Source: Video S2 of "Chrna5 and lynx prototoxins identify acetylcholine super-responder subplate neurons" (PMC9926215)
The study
The authors compare two genetically labelled groups of deep-layer neurons in the mouse medial prefrontal cortex, those expressing Chrna5 (the α5 nicotinic receptor subunit) and those expressing Syt6 (a layer 6 corticothalamic marker), and test how each responds to acetylcholine.

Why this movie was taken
It is an example of the calcium imaging in Syt6+ neurons. An acute brain slice from an adult Syt6-Cre/+ Ai96/+ mouse carries the calcium sensor GCaMP6s (green, brighter when calcium rises) in Syt6+ neurons only. Layer 6 is filmed by two-photon microscopy while 1 mM acetylcholine is applied for 15 s. It is probably the baseline recording, without receptor blockers, though this is not stated. Single panel, no printed clock or scale bar. Methods give 0.9 frames per second and 2.4 pixels per µm (field about 213 µm wide if uncropped); the moment of application is not marked.

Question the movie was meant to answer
Does GCaMP6s fluorescence change when acetylcholine is applied, and if so, in which cells, when and for how long?

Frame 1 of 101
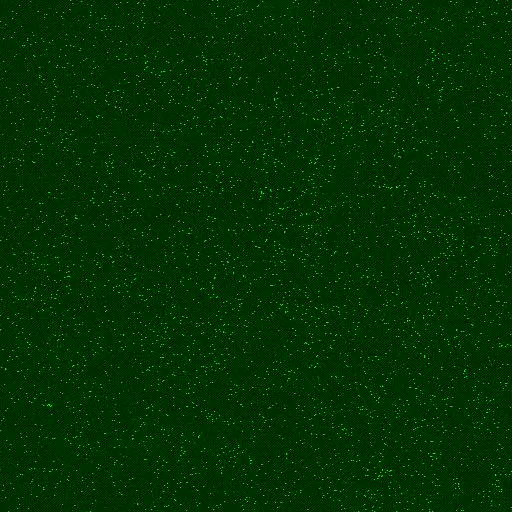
The Syt6+ neurons in this slice of prefrontal layer 6 appear to be at rest, with too little calcium-bound GCaMP6s to reveal their cell bodies: the frame holds only scattered single-photon-like specks, with at most a few faint clusters that cannot be assigned to cells. Only these neurons carry the sensor, so neighbouring Chrna5+ cells without Syt6, interneurons and glia are invisible here.

In other work, Syt6+ cells are mostly corticothalamic pyramidal neurons that send prefrontal output to the thalamus. At rest, pumps and exchangers keep cytosolic calcium near 100 nM or below, where GCaMP6s is dim. Firing opens voltage-gated calcium channels, and the sensor then brightens over hundreds of milliseconds and fades over seconds, so it reports bursts of activity rather than single spikes at this frame rate.

Acetylcholine normally comes from basal forebrain axons, whose cell bodies are probably cut off in this slice; the bath pulse replaces that input. It could depolarize the cells quickly through nicotinic channels, more slowly through Gq-coupled M1-type muscarinic receptors, or indirectly through the local network. Inhibition is also possible, but a baseline this dark would hide a decrease. Darkness alone cannot show how many Syt6+ neurons lie in this plane; a response would.

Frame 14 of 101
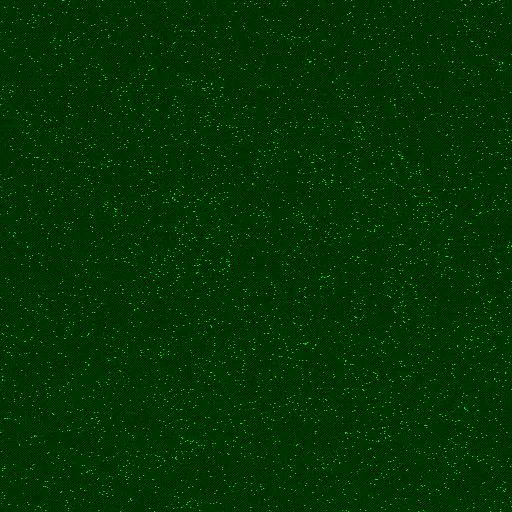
The Syt6+ neurons stay quiet over this interval, about 14 s if every acquired frame was kept. No cell body emerges, and the specks reshuffle without a spot holding its place. The faint clusters in the first frame do not persist, so they were probably chance groupings of photons rather than dim cells.

GCaMP6s fades over seconds, so a strong burst should have left a soma-sized glow lasting into neighbouring frames, and none appears. Isolated spikes or subthreshold depolarization could still be hidden in this noise. Such silence is usual in acute slices, where pyramidal cells rest well below threshold with much of their long-range excitation cut away.

Acetylcholine has probably not yet reached these cells, but the application is unmarked, so drug that has arrived without yet raising calcium cannot be excluded. Either way, this stretch gives a steady baseline: a later rise would not simply continue ongoing firing.

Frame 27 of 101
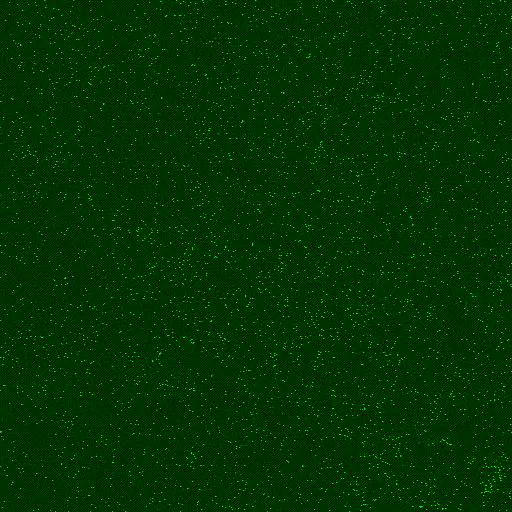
One Syt6+ neuron has probably begun to raise its calcium while the rest of the labelled population stays silent. At the margin of the field, GCaMP6s signal gathers into a loose patch about 10 µm across, the size of a small pyramidal soma. It is present by frame 25 and still in the same place at frame 27, about 2 s later if no frames were dropped. Earlier chance clusters did not hold their position, so this is the first credible cell, though still faint.

A glow lasting seconds suits a short burst of spikes or sustained depolarization, either of which would let calcium in through voltage-gated channels. It could be the most excitable cell, or the first one reached, responding to acetylcholine. One spontaneously active cell would look the same, and a single cell cannot separate nicotinic from muscarinic drive. If acetylcholine is arriving, other Syt6+ somata should follow within seconds; if this cell fades alone, spontaneous firing becomes likelier.

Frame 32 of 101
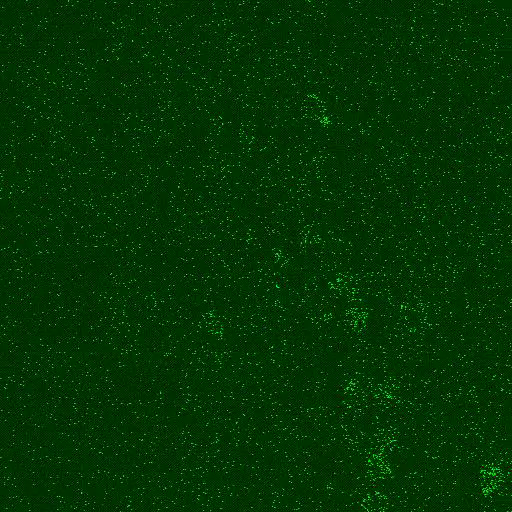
The Syt6+ neurons are now being recruited as a population, so acetylcholine is probably reaching them and exciting them; a lone spontaneously active cell no longer explains the signal. The first cell has brightened and stayed lit. A neighbour about 50 µm away begins to emerge around frame 29, several more join at frames 30 to 31, and about fifteen soma-sized patches of GCaMP6s signal rise above their surroundings by frame 32, many of them still faint.

This wave takes roughly 5 s and runs broadly from the first cell's side of the field toward the opposite side, where most of the area is still dark. The order is not strict: a soma about 165 µm from the first cell is already rising at frames 31 to 32, while one only about 65 µm away is still dark. An advancing drug front could produce the broad trend, with differences in threshold or depth in the tissue scattering it. Spread through synapses is possible but not needed.

Several cells build up over successive frames, which suits firing that accelerates as calcium entry outpaces extrusion. Slow muscarinic depolarization would do this, but so would nicotinic current growing as acetylcholine accumulates, so onset alone cannot name the receptor.

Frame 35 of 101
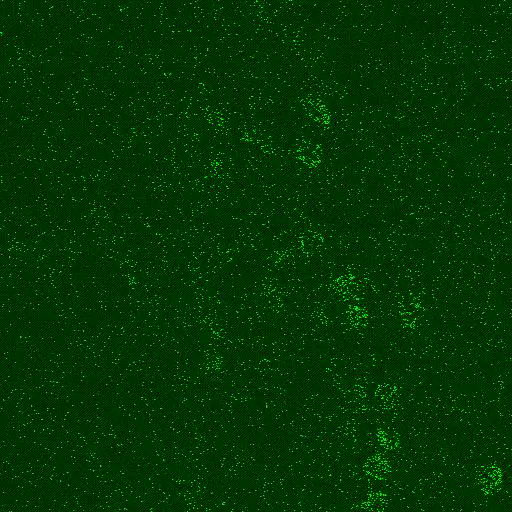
The Syt6+ population is still being recruited, and the cells already active are staying active. Over about 3 s, the number of somata above background grows from about fifteen to about twenty-five, with the additions mostly farther from the first cell, although those on the far side of the field are still faint. The first cell is still lit about 11 s after it appeared. A single brief burst would probably have faded by now, so repeated firing or sustained depolarization must be keeping calcium entry going.

A simple drug front does not explain the whole order: one cell emerges at frames 34 to 35, about 3 s after a neighbour some 20 µm away that is farther from the first cell. Differences in excitability, receptor content or depth probably add their own delays.

Several somata now look like rings around a dimmer centre, as expected for GCaMP6s held in cytoplasm and largely excluded from the nucleus. This strengthens their identification as cells, but does not identify the receptor.

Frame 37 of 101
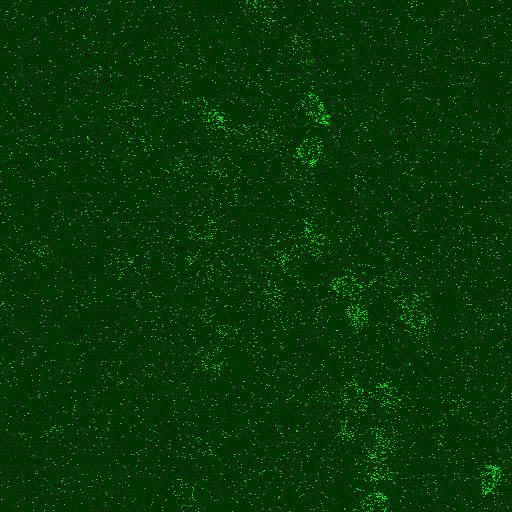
The Syt6+ population is holding its calcium response and still adding weaker members, probably because acetylcholine is still present. Nearly all the established somata stay lit over these 2 s or so, and those on the side far from the first cell are still brightening. A small patch beside the dense cluster nearest the first cell holds its place from frame 36 to 37. Farther from the first cell, one soma that was faint at frame 35 is clearer by frame 37. Other hazy patches there, seen mainly in frame 37, need to persist before they count as cells.

These late cells include one beside neurons that responded early, so distance from a drug front cannot be the only delay. Threshold, receptor content and depth remain likely contributors.

The first cell has now been lit for about 13 s. That is still within the length of a 15 s pulse, so persistence alone does not yet separate continued receptor drive from slower muscarinic signalling.

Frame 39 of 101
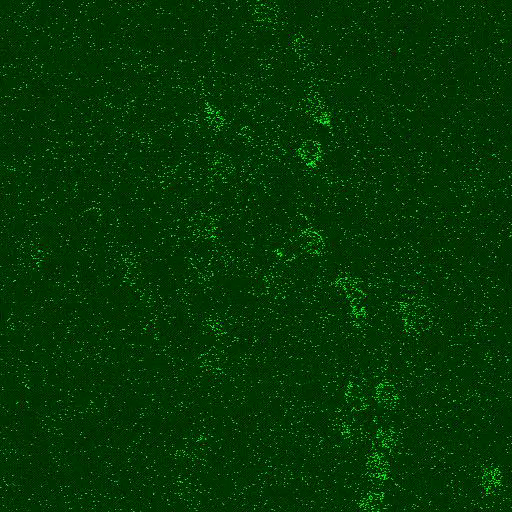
The Syt6+ population is sustaining its response, and recruitment is nearly complete. Over thirty somata are now above background, spread over most of the field, including weak ones on the far side that were provisional at frame 37 and hold their places through frames 38 and 39. These newcomers are probably cells with a small calcium rise or lying partly out of focus. Distance alone does not set response strength: the ring-shaped pair and a wedge-shaped soma lie far from the first cell, yet are already among the brightest. Weaker receptor drive or greater depth could explain the dim cells.

Most established neurons stay lit, and a mid-field soma becomes a clearer ring around its nucleus. Single-frame changes in brightness are no larger than photon noise, so no cell has convincingly begun to recover.

The first cell has now been active for about 15 to 16 s, roughly the length of the pulse. Acetylcholine may linger in the tissue after application ends, so this still cannot distinguish ongoing receptor occupancy from slow muscarinic signalling.

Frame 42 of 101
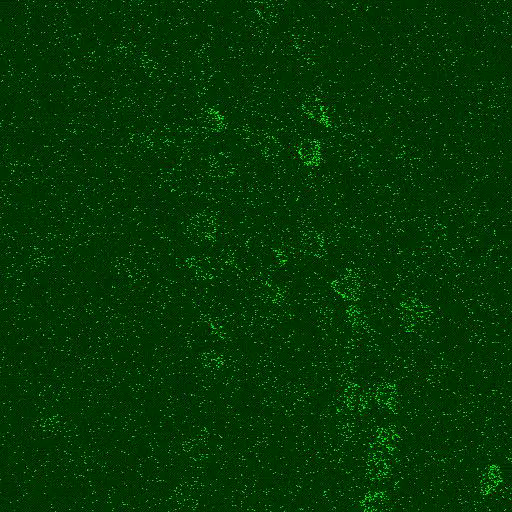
The Syt6+ population is on a plateau: its average calcium signal is unchanged over these 3 s or so. The cells nearest the first responder stay lit, and the neighbouring pair of somata far from it keeps GCaMP6s in clear cytoplasmic rings, so calcium entry is still balancing extrusion. The weaker far-side cells flicker in and out of single frames, but together they hold their level, which suits a steady small calcium rise seen through photon noise.

A mid-field ring soma dims at frame 42 after being bright at frame 41. A one-frame drop like this does not show that pumps and exchangers are gaining, since GCaMP6s fades over seconds and the neighbouring cells do not follow.

The first cell has now been active for about 19 s, longer than the 15 s pulse. Slow muscarinic signalling could outlast the drug supply like this, but so could acetylcholine lingering in the tissue.

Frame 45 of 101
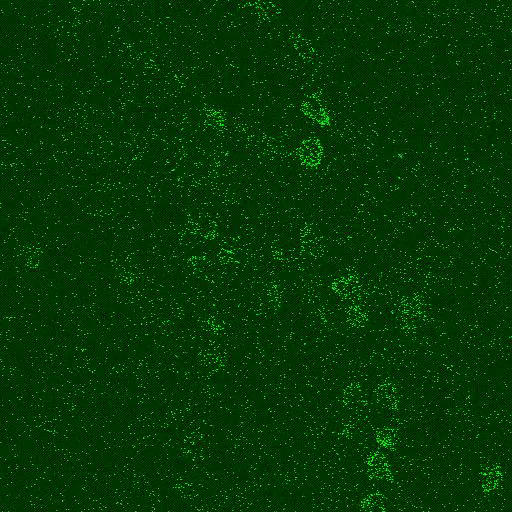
The Syt6+ population is holding its plateau at about its highest level. The neighbouring pair of ring-shaped somata, far from the first responder, strengthens further through frame 45. They joined after the first cells, so they are reaching their maximum later; later drug arrival or slower depolarization could explain the lag. Two weaker cells beyond them stay lit at a low level. They have been rising since about frames 35 to 37, so they are weakly driven, or partly out of focus, and not newly recruited.

Nearer the first cell, one of two adjacent somata looks somewhat fainter from frame 43 onward while the other does not. The mid-field soma that dipped at frame 42 is lit again. Calcium clearance is therefore not yet winning in any group of cells.

The first cell has been active for about 22 s. One decaying burst fits this poorly; continuing calcium entry, sustained by lingering acetylcholine, slow muscarinic excitation or both, fits better.

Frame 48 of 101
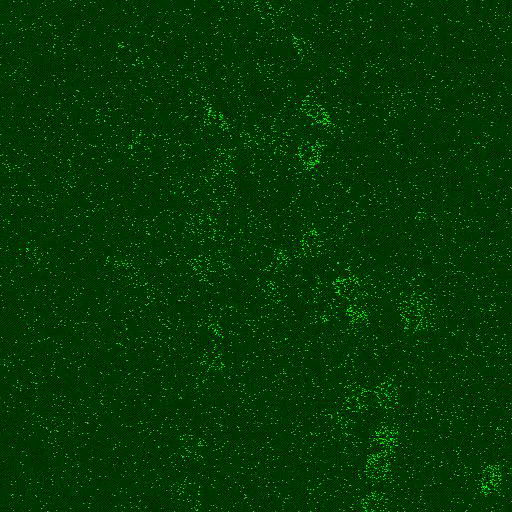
The Syt6+ population is still on its calcium plateau, with no convincing recovery. The neighbouring pair of ring-shaped somata, the strongest at frame 45, look weaker by frames 47 to 48, and a loose group of weak mid-field somata blurs at frame 48. Averaged over these frames, however, the population is within a few percent of its level before frame 45. Such a small change could mean calcium entry is beginning to slow, or simply photon noise, since a real fall should continue over several frames as pumps and exchangers clear calcium and GCaMP6s releases it.

The first responder and the dense cluster near it remain lit, so early recruitment has not brought early recovery.

The first cell has now been active for about 25 to 26 s, well beyond the pulse length. Sustained muscarinic excitation becomes more plausible, but lingering acetylcholine acting on either receptor class remains possible.

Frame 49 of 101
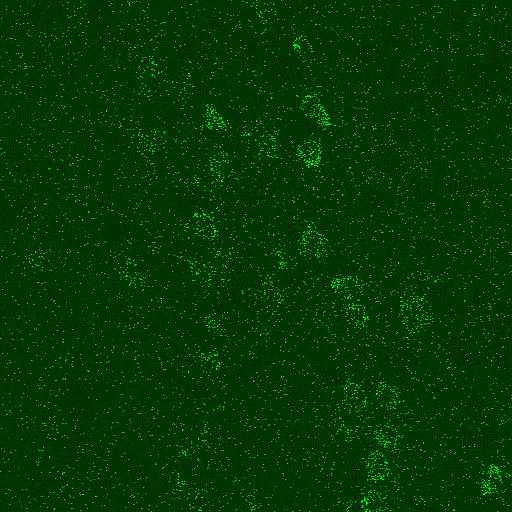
The Syt6+ population is still holding its calcium response across the field. About 1 s later, the slight dimming at frame 48 has reversed: the neighbouring pair of ring-shaped somata is clearly lit, with the one nearer mid-field a fuller ring. In the weak mid-field group, at least one cell shows cytoplasmic GCaMP6s around a dimmer nucleus. A wedge-shaped soma farther from the first responder is also clear, its outline fitting a pyramidal neuron.

Renewed firing could brighten GCaMP6s this quickly, but several cells sharpening together in one frame could equally reflect noise or video compression, so this is not a second wave.

The first responder remains lit after about 27 s, and the cluster near it persists, perhaps slightly fainter. Continued calcium entry therefore still matches extrusion in most cells, through lingering acetylcholine, slow muscarinic excitation or both.

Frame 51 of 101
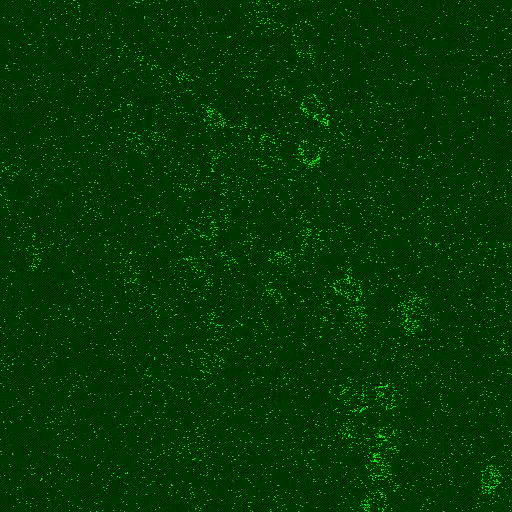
The Syt6+ population is still active, and its average calcium is perhaps just starting to slip. Over frames 49 to 51 the mean signal is about 7% below its level at frames 40 to 45, barely more than the noise allows, and nearly half the cells show no fall. This would fit calcium entry beginning to lag slightly behind pumps and exchangers.

Individual fades are less secure. A mid-field soma that formed a full ring at frame 49 thins by frame 51, and a small soma at the far edge of the field dims, but frame 49 was unusually crisp. Neither shows that weakly driven cells recover first.

The neighbouring ring-shaped pair, the wedge-shaped soma, the cluster near the first responder and the first responder itself all stay lit, the last after about 29 s. Calcium entry continues, but whether lingering acetylcholine or slow muscarinic signalling sustains it remains open.

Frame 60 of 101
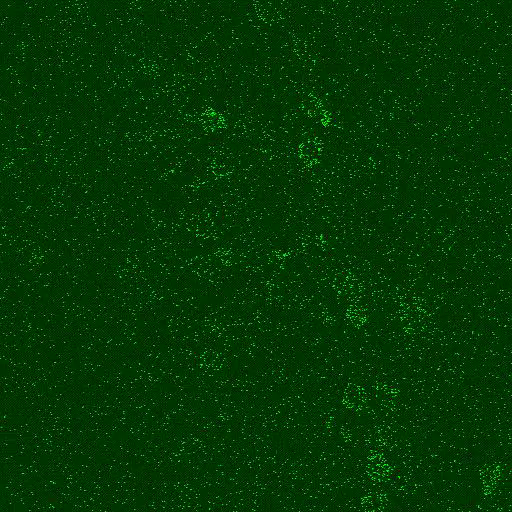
The Syt6+ population has begun a slow, shared recovery: calcium extrusion is now gaining on entry in most cells. Averaged over frames 52 to 60, the cells have lost about a fifth of their plateau signal, and roughly four in five are lower than before. The loss includes the first responder, which keeps about three quarters of its plateau, and the dense cluster near it.

Among the brighter cells the fall is similar within noise. Two touching mid-field somata each keep about three quarters, even though one looks blurred and the other clear at frame 60. The ring-shaped pair and the wedge-shaped soma remain well lit. A common cause, such as falling acetylcholine or the decline of a shared second-messenger drive, therefore explains this stage without differences between individual cells.

The first responder remains visible after about 39 s. GCaMP6s decay alone is too fast to explain this; prolonged muscarinic excitation is plausible, but lingering acetylcholine remains possible.

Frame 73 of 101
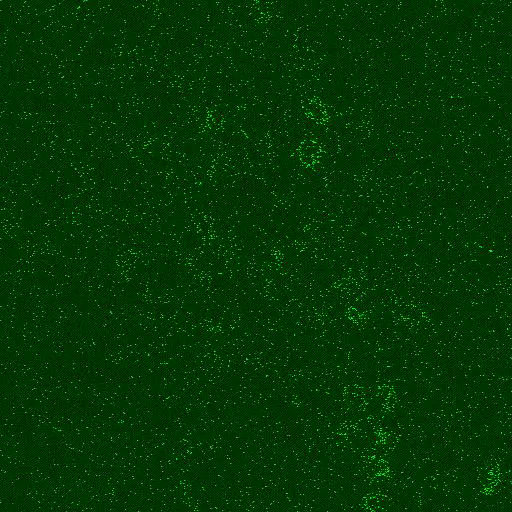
The Syt6+ population is moving further into recovery, with nearly all active cells losing calcium gradually. By frames 66 to 73 the average cell is at about 60% of its plateau. The weak mid-field cells and the dense cluster look sparse in single frames, but remain raised when frames are combined. This slow decline suggests firing is tapering while pumps and exchangers clear calcium, since unopposed GCaMP6s decay would take only seconds.

The cells are also beginning to diverge. A broad, hazy soma beside the touching mid-field pair is down to about 40%, while the wedge-shaped soma and the farther cell of the ring-shaped pair keep about 70%. The nearer ring cell almost vanishes at frames 71 to 72 but forms a ring again at frame 73, so that dip is not recovery. Early recruitment does not predict early recovery, so washout following the same path as arrival is unlikely to be the whole story.

The first responder remains visible after about 53 s. Acetylcholinesterase and washout should be lowering acetylcholine. In prefrontal layer 6, nicotinic receptors usually carry most cholinergic excitation and their α4β2-type desensitizes over seconds, whereas muscarinic excitation is slower (PMC3949016). Slow muscarinic drive therefore gains plausibility, but remains unproven without blockers.

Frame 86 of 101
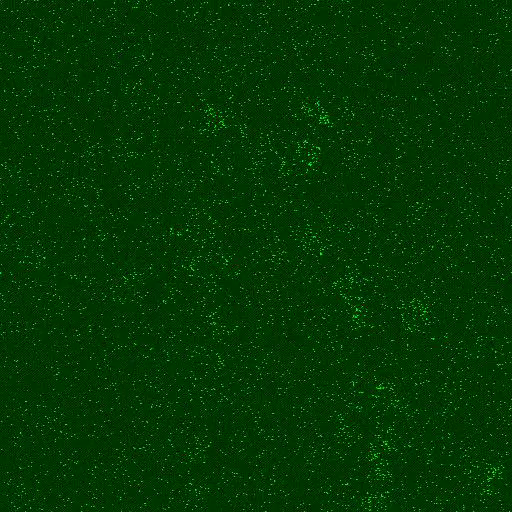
The Syt6+ population keeps losing calcium gradually and passes half of its plateau at about frame 77, but has not returned to baseline. By frames 79 to 86 the average cell keeps a little over 40%. Close neighbours now differ beyond noise: the nearer cell of the ring-shaped pair is fragmentary from frames 77 to 84 and down to about a third, with a partial return at frame 86, while the farther cell keeps about half, including a strong crescent of cytoplasmic signal. The dense cluster also becomes patchier, one member fading well ahead of the cell next to it. The two touching mid-field somata, by contrast, fade together. Receptor drive, excitability or calcium handling probably differs from cell to cell.

The first responder is looser, but still distinct after about 68 s, whereas most visible recruitment took roughly 10 s. This asymmetry suggests that the drive outlasts its trigger. Gq signalling could do this: M1-type receptors suppress M-type potassium channels, and in sympathetic neurons these need PIP2 resynthesis to recover, although whether PIP2 loss is what closes them is debated (PMC10287826). IP3-driven release from internal stores could also contribute, so GCaMP6s alone cannot prove continued firing. Slow washout remains possible.

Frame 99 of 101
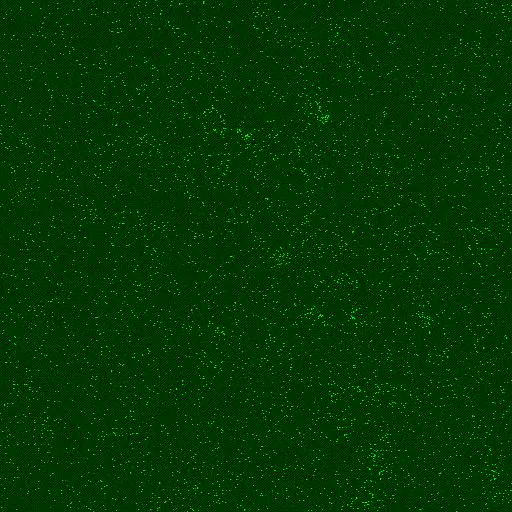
The Syt6+ population is well into recovery but not yet at baseline: by frames 92 to 99 the average cell keeps about a quarter of its plateau signal, with calcium extrusion winning in nearly every cell. The nearer cell of the ring-shaped pair fades almost into background, apart from a hazy return at frame 90. The wedge-shaped soma is reduced to loose specks, and the touching mid-field somata shrink to fragments. In the dense cluster, one cell is nearly dark while the cell about 10 µm from it keeps a third of its signal. The first responder is still traceable after about 82 s, and the farther cell of the ring-shaped pair keeps its crescent, so recovery still differs between close neighbours.

One compact mid-field patch about 7 µm across stands out because its neighbours have dimmed. It joined with the others at about frame 31 and still holds about three quarters of its plateau, so it is slow to recover, and not a new burst or a second wave. It is probably a small part of one soma or a dendrite, where calcium entry or clearance may differ from that in a whole soma.

The decline of the response argues against lasting calcium overload or damage. Its slow tail still favours muscarinic signalling, but receptor blockers would be needed to separate that from slow acetylcholine washout.

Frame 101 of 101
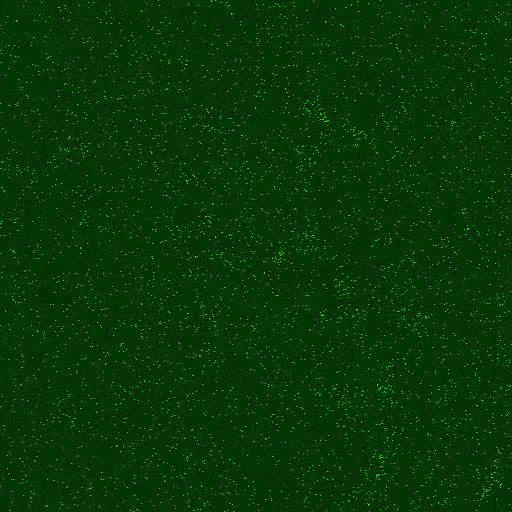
The Syt6+ population ends with calcium still slightly raised: over the last five frames the average cell keeps about a fifth of its plateau, and roughly half of the responding cells remain measurably above baseline. The farther cell of the ring-shaped pair keeps part of its crescent, and the first responder remains traceable as loose specks about 84 s after it appeared. The nearer cell of the pair is now at baseline within noise, so the haze there at frame 101 is not renewed activity. The compact mid-field patch is fainter but still present at frames 100 and 101.

Overall, Syt6+ neurons were recruited mostly within about 10 s, held raised calcium beyond the length of the pulse, and then lost it gradually over most of a minute, first together and later at different rates. The population timing fits acetylcholine excitation, although its application is unmarked. The prolonged tail suggests slow muscarinic signalling, while a nicotinic contribution, network input and slow washout remain possible. Only receptor blockers could separate them, and complete recovery lies beyond this recording.

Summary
Syt6+ neurons, which elsewhere are mainly corticothalamic, were quiet at first and then showed a shared, long-lasting calcium rise. Assuming 0.9 frames per second with none dropped, no soma was distinguishable until about 27 s (frame 25), when one neuron appeared at the field margin. About fifteen were raised by 34 s (frame 32), about twenty-five by 38 s (frame 35) and over thirty by 41 to 42 s (frames 38 to 39). Acetylcholine probably depolarized them, opening voltage-gated calcium channels; in similar slices the same dose fires layer 6 pyramidal cells from rest (PMC5758509). Release from internal stores may have contributed.

GCaMP6s marked cytoplasmic rings around dimmer nuclei, and the population held its plateau until about 52 s (frame 48). Recovery was gradual: about 80% of the plateau remained at frames 52 to 60, 60% at frames 66 to 73, half at about 84 s (frame 77) and roughly a fifth at the end (111 s, frame 101). Muscarinic Gq signalling, which suppresses M-type potassium channels, could explain the slow tail, but so could lingering acetylcholine.

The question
Yes, GCaMP6s fluorescence rises, but the movie answers the question only partly. Frames 1 to 24 show a dark baseline, frames 25 to 38 recruitment, frames 39 to 48 the plateau and later frames the decline. About 38 soma-sized sites respond, roughly half of them weakly. The first cell stays above background for about 84 s, and about half of all sites are still slightly raised at the end.

The shared rise fits acetylcholine, and the paper's matching movie also begins to brighten at frame 25, as expected if the drug is applied at a fixed time. The application is still unmarked, so latency is unknown and causation is inferred. Cells that were dark throughout cannot be counted, and decreases would be hidden, so the responding fraction is also unknown. Without blockers, the receptor and any network contribution remain unresolved.

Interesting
1. Close neighbours diverge late. The fall is similar in the brighter cells to frame 60, but by frames 92 to 99 one cell of the ring-shaped pair keeps about a third of its signal and the other, about 20 µm away, about a sixth; two cluster cells 10 µm apart keep 35% and 10%. When a cell joined does not predict how long it lasts. Receptor content, excitability or calcium handling may differ between Syt6+ cells. I am fairly confident of the difference, not of its cause. Repeated pulses with paired patch recordings, followed by receptor transcript labelling, would test it.

2. The response outlasts a 15 s pulse by up to a minute. This could be a persistent excitable state that prolongs corticothalamic output. I am confident of the duration, but not of continued firing. Simultaneous cell-attached recording, a tracer dye in the pulse, and M1 antagonists or M-channel openers would separate firing, washout and muscarinic drive.

3. The farther cell of the ring-shaped pair keeps its strongest signal at one end from about frame 32 to 101. A faint fixed speck lies there before the response, perhaps an autofluorescent granule, but the end still gains about twice as much signal as the rest of the rim. This may mean local calcium entry or store release near a dendrite, or simply thicker cytoplasm there. I am unsure. Co-expressing a calcium-insensitive fluorophore, imaging in depth and depleting stores would test it.

